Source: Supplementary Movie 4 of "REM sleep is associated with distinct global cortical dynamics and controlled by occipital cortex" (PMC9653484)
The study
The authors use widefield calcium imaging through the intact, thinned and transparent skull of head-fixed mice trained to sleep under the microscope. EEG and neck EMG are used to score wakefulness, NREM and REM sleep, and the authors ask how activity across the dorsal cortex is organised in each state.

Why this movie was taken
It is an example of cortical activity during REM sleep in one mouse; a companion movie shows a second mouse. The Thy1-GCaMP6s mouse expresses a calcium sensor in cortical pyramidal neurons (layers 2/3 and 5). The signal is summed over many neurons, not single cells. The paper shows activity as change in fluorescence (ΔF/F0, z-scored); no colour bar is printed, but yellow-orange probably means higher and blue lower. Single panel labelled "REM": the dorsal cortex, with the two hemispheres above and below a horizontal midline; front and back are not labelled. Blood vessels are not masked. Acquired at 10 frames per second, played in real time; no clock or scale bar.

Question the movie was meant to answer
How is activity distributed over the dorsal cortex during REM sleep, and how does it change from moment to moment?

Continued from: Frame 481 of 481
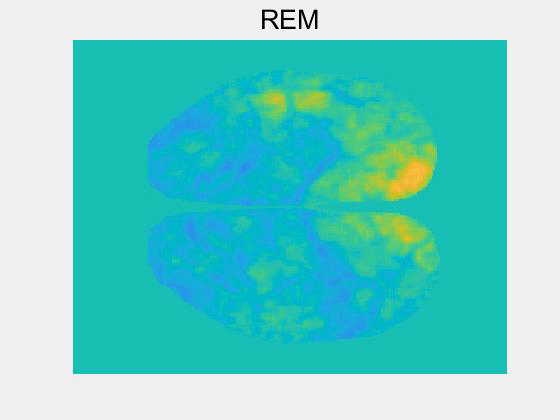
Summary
In REM sleep, the cortex is known to enter a wake-like, cholinergic state. GCaMP6s in pyramidal neurons shows how that activation is distributed here, with areas inferred from position. Activity began mildly frontal and posteromedial (0 s), then shifted within 3–4 s to bilateral, probably retrosplenial, cortex. This territory peaked near 5 s, outlasted visual activity (7–11 s), and surged again near 14–15 s. Larger surges jumped up at about 20, 27.5, 32.5 and 43 s, several after slower build-ups, and waned gradually or collapsed (30–31 s). These surges generally started in retrosplenial cortex and spread outward, with visual cortex following by about 0.1–0.4 s, sometimes later and unequally between hemispheres. The front border barely moved, so the spread stayed within posterior cortex. Somatosensory and lateral patches appeared as surges waned (around 18, 24, 31, 38 and 46–48 s), though not clearly in the long lull near 40 s. The signal averaged over the imaged cortex stayed near zero throughout, so a shared average was probably removed and every area is shown relative to the rest. The repeated frontal drops during surges are therefore largely expected. Anterior thalamus and subiculum, known to excite retrosplenial neurons (PMC8233040), plus callosal coupling could explain the bilateral events, but none was recorded.

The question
The movie answers this well for relative activity. In this mouse, REM activity is clearly uneven: probable retrosplenial cortex dominates and starts most surges, visual cortex joins intermittently, and frontal cortex is mostly low relative to the rest. Frames 87 and 216 show a medial core without and with broad visual recruitment; frame 306 shows the core collapsing and activity spread laterally; frame 481 shows lateral sensory foci. Frame 1 shows that posterior dominance is not constant. The pattern changes within tenths of a second to seconds. Whole-cortex rises or falls cannot be read from it. The second REM mouse shows similar posterior dominance, and in a companion recording retrosplenial signal is much higher after the switch from NREM to REM, so the pattern is not confined to this clip, though a few examples cannot show how typical it is. Orientation and area names are inferred, and blood volume and motion remain possible partial contributors.

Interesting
1. Retrosplenial cortex often built up for 1–1.5 s, then jumped within half a second, with visual cortex following (26–27.7 and 41–43 s). Rising excitability may reach a point where it spreads, or meet a shared volley. In rats, hippocampal-retrosplenial interaction peaks during phasic REM events of about 2 s, with faster theta (PMC8219679). I am confident of the pattern, not the cause. Hippocampal and pontine recordings, then silencing retrosplenial cortex, anterior thalamus or subiculum, would test it.

2. Lateral somatosensory patches recurred as posterior activity waned, unequally between hemispheres. They could reflect twitch feedback or an internal shift between networks. Removing the average favours such opposition, but not compact patches in particular places. My confidence is moderate, because the pairing failed near 40 s. Whisker and limb video, with and without sensory nerve block, would separate these.

3. Frontal cortex mirrored posterior surges with no measurable delay. Removing a shared average can create such opposition (PMC4923135), and blood-volume responses usually lag by 1–2 s (PMC7758068). Yet frontal signal fell roughly twice as far as other non-posterior cortex, or more, while limb-trunk patches often held or rose. Frontal cortex may be suppressed, or merely less recruited; confidence in suppression is low. Traces without the average removed, corrected with 405-nm excitation, and frontal electrode recordings would decide.

